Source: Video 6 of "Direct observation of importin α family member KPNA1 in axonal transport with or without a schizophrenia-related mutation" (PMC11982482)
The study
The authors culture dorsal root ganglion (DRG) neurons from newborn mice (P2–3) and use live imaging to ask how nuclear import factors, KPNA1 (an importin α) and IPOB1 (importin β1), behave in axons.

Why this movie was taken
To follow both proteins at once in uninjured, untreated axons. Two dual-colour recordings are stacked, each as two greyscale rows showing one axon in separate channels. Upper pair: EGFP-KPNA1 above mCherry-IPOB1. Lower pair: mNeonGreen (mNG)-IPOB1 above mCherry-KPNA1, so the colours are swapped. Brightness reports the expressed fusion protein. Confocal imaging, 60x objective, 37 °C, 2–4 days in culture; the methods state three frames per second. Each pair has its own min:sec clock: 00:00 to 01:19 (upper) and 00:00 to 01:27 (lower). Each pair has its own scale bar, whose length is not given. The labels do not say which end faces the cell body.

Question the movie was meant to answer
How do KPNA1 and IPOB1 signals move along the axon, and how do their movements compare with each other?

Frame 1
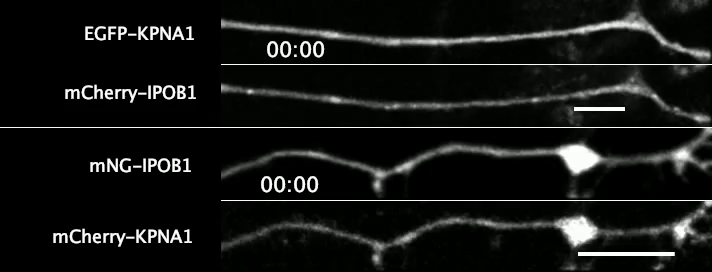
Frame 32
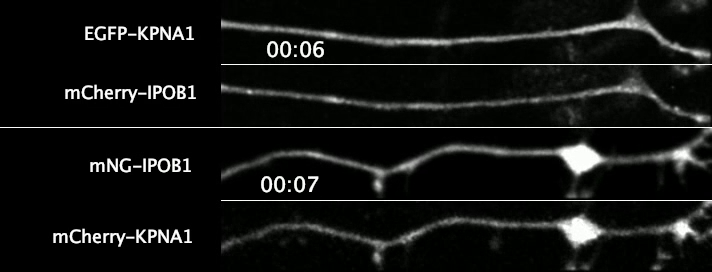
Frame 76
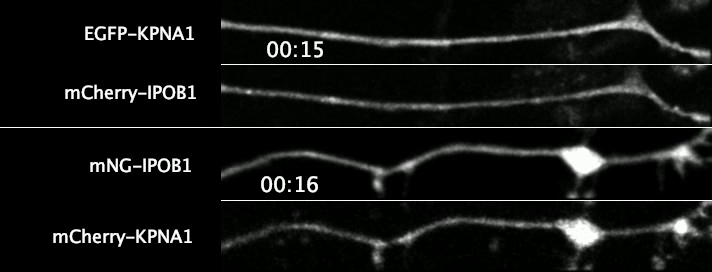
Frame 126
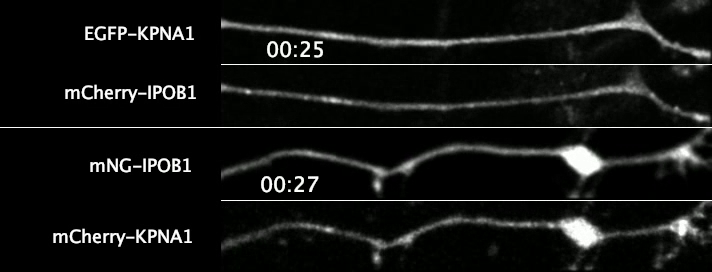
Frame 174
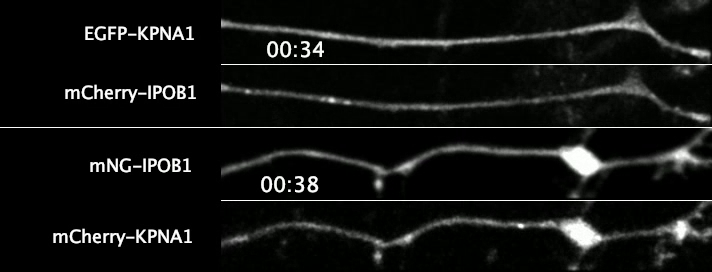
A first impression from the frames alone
The most discrete moving spots follow the mCherry tag, not one particular importin. Seen: in the upper axon the clear spots are in mCherry-IPOB1 while EGFP-KPNA1 is nearly smooth. In the lower axon, with colours swapped, the clear spots are in mCherry-KPNA1 while mNG-IPOB1 is nearly smooth. Established: mCherry resists acid and proteolysis and can stay bright in endolysosomes, where EGFP and mNeonGreen are dimmed. Inference: some KPNA1-only or IPOB1-only carriers may be endolysosomes holding fusion protein or cleaved mCherry, so apparent separation of the importins could partly reflect the tag. The fast, bidirectional, reversing runs would also suit such organelles. Against a pure tag effect, the late upper spot also carries weaker EGFP-KPNA1, and my notes record that free mCherry formed no moving spots in the study's other recordings. A free-mCherry control may not reproduce degradation of a fusion protein.

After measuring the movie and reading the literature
Moving importin spots mostly follow the red tag
In two nerve fibres with the colours swapped, ten of eleven clearly measured moving-spot paths traced in the red-tagged import protein had little or no green partner signal, so the label might create part of the apparent separate travel, but with one fibre per arrangement the cause is untested and two moving green spots speak against a pure label effect.

The authors ask whether two nuclear-import proteins, KPNA1 and IPOB1, travel together in axons. This movie shows green KPNA1 with red IPOB1 in one axon, and the reverse colours in another. The test that would decide why movers follow a tag - many axons in both arrangements, with lysosome markers and an acid-stable tag - cannot be run here.

The observation holds for these two axons. I followed twelve paths in the mCherry rows; eleven were clear, and ten of those had little or no matching green. Some paths are probably the same organelle re-emerging, so perhaps seven carriers are independent. A moving-line filter, not seeded by hand, also favoured mCherry in both axons, though patch counts were less lopsided than area. Simulated green movers at contrast 0.3 were recovered in 60 of 60 and 56 of 60 trials; at 0.1 nearly all were missed, and very slow ones were not simulated. Counts of all spots, moving or not, do not split by tag.

Each green row has one clear mover. The late upper IPOB1 spot carries EGFP-KPNA1 at a quarter to three-fifths of its red contrast. In the lower axon an mNG-IPOB1 body runs just ahead of a separate red KPNA1 spot, then slows and holds both colours. That run is evidence for a separate IPOB1 carrier.

The cause is open. mCherry is known to persist in acidic, digestive organelles where green proteins dim, and can be cut from its partner there. The paper places KPNA1 with late endosomes and lysosomes. So some red-only spots may not be importin-selective carriers. But EGFP-KPNA1 stays bright on three LysoTracker organelles in Video 9, one of them moving, free mCherry forms no clear movers in Video 5, and antibody and proximity data in the paper find little overlap in axons. The red spots also differ between axons: slow above, mostly fast below. With one axon each, tag and axon cannot be separated.

Fig. 4A already plots the lower axon, with many magenta and three green tracks. The 25% co-migration figure counts mCherry-KPNA1 spots. I found no figure or number for the swapped pair and no mention of tag stability in the passages read. The closest paper I opened reports a direct mNeonGreen-versus-mScarlet mismatch in C. elegans.

My judgement: a measurable asymmetry in two axons, of a known kind, that raises a fair question about the live-imaging part of the separate-transport claim but does not overturn it. I put the tag reading at 45% and real carriers plus axon variation at 40%. Counting movers for each importin in both arrangements across the authors' recordings would be the first test.

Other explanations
1. Real separate carriers plus axon-to-axon variation (about 40%). For: endogenous staining and PLA in the paper find little axonal KPNA1-IPOB1 overlap; free mCherry makes no clear movers; one axon per arrangement; 1 mNG-only run is direct evidence. Against: 0 EGFP-KPNA1-only movers in the upper axon.
2. A larger diffuse green pool or display scaling lowers green contrast (about 10%). For: shaft 112 versus 75 (upper) and 88 versus 77 (lower); absolute expression unknown. Against: injected movers at 0.3 recovered 60/60 and 56/60; EGFP-DIC1 movers are visible in Videos 5 and 7. The injection test shows visibility at a given contrast; it cannot exclude dilution by unbound protein.
3. mCherry-driven aggregation (about 5%). For: PMC9278655 reports mCherry aggregates in neuron cell bodies. Against: free mCherry is smooth here.
Channel lag or misregistration is not favoured: no matching green peak within 15 px, static structures align at 0-1 px.

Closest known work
Nearest: PMC10085801 (opened, passages): the same protein tagged with mScarlet or mNeonGreen gives different patterns; it states that green quenching causes lysosomal false negatives and cleaved red tags cause false positives. Same principle; differs in being a lysosomal/secreted C. elegans protein. Left as new: only a swapped-tag asymmetry of moving axonal importin spots, in 2 axons.
PMC11982482 (opened; source): independent migration and endolysosome association; no comparison by tag.
PMC3931630 (opened, passages): mCherry resists acid and is released from a lysosomal fusion; lumenal protein, cell lines.
PMC9278655 (opened, passages): mCherry aggregates in hippocampal neuron cell bodies and cites lysosomal accumulation of mCherry; no fusion transport.
PMC4207750 (search abstract only): EGFP still emits weakly near pH 6, so dimming may be partial.
My searches found no paper testing tags on axonal importins.

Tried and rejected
Repeated frames removed (398 to 201). Channel delay: not supported by offset profiles. Low green sensitivity: rejected only for contrasts of 0.3 or more at 0.5 px per image or faster; not for dim or slow movers. Injection into the mCherry rows did not complete, so sensitivity was not compared both ways. All-spot counts: no tag split. Coincidence statistics were above shifted nulls but inconclusive: LysoTracker spots with EGFP-KPNA1 0.41 versus null 0.26; EGFP-KPNA1 spots with LysoTracker 0.71 versus 0.46; Venus-KPNA1 spots with Rab7a 0.75 versus 0.37. A first hand-set mNG path suggested shared mCherry; an optimised path showed a nearby separate mCherry mover during the run, though local mCherry averages on that path (0.24-0.38) were contaminated by that neighbour.

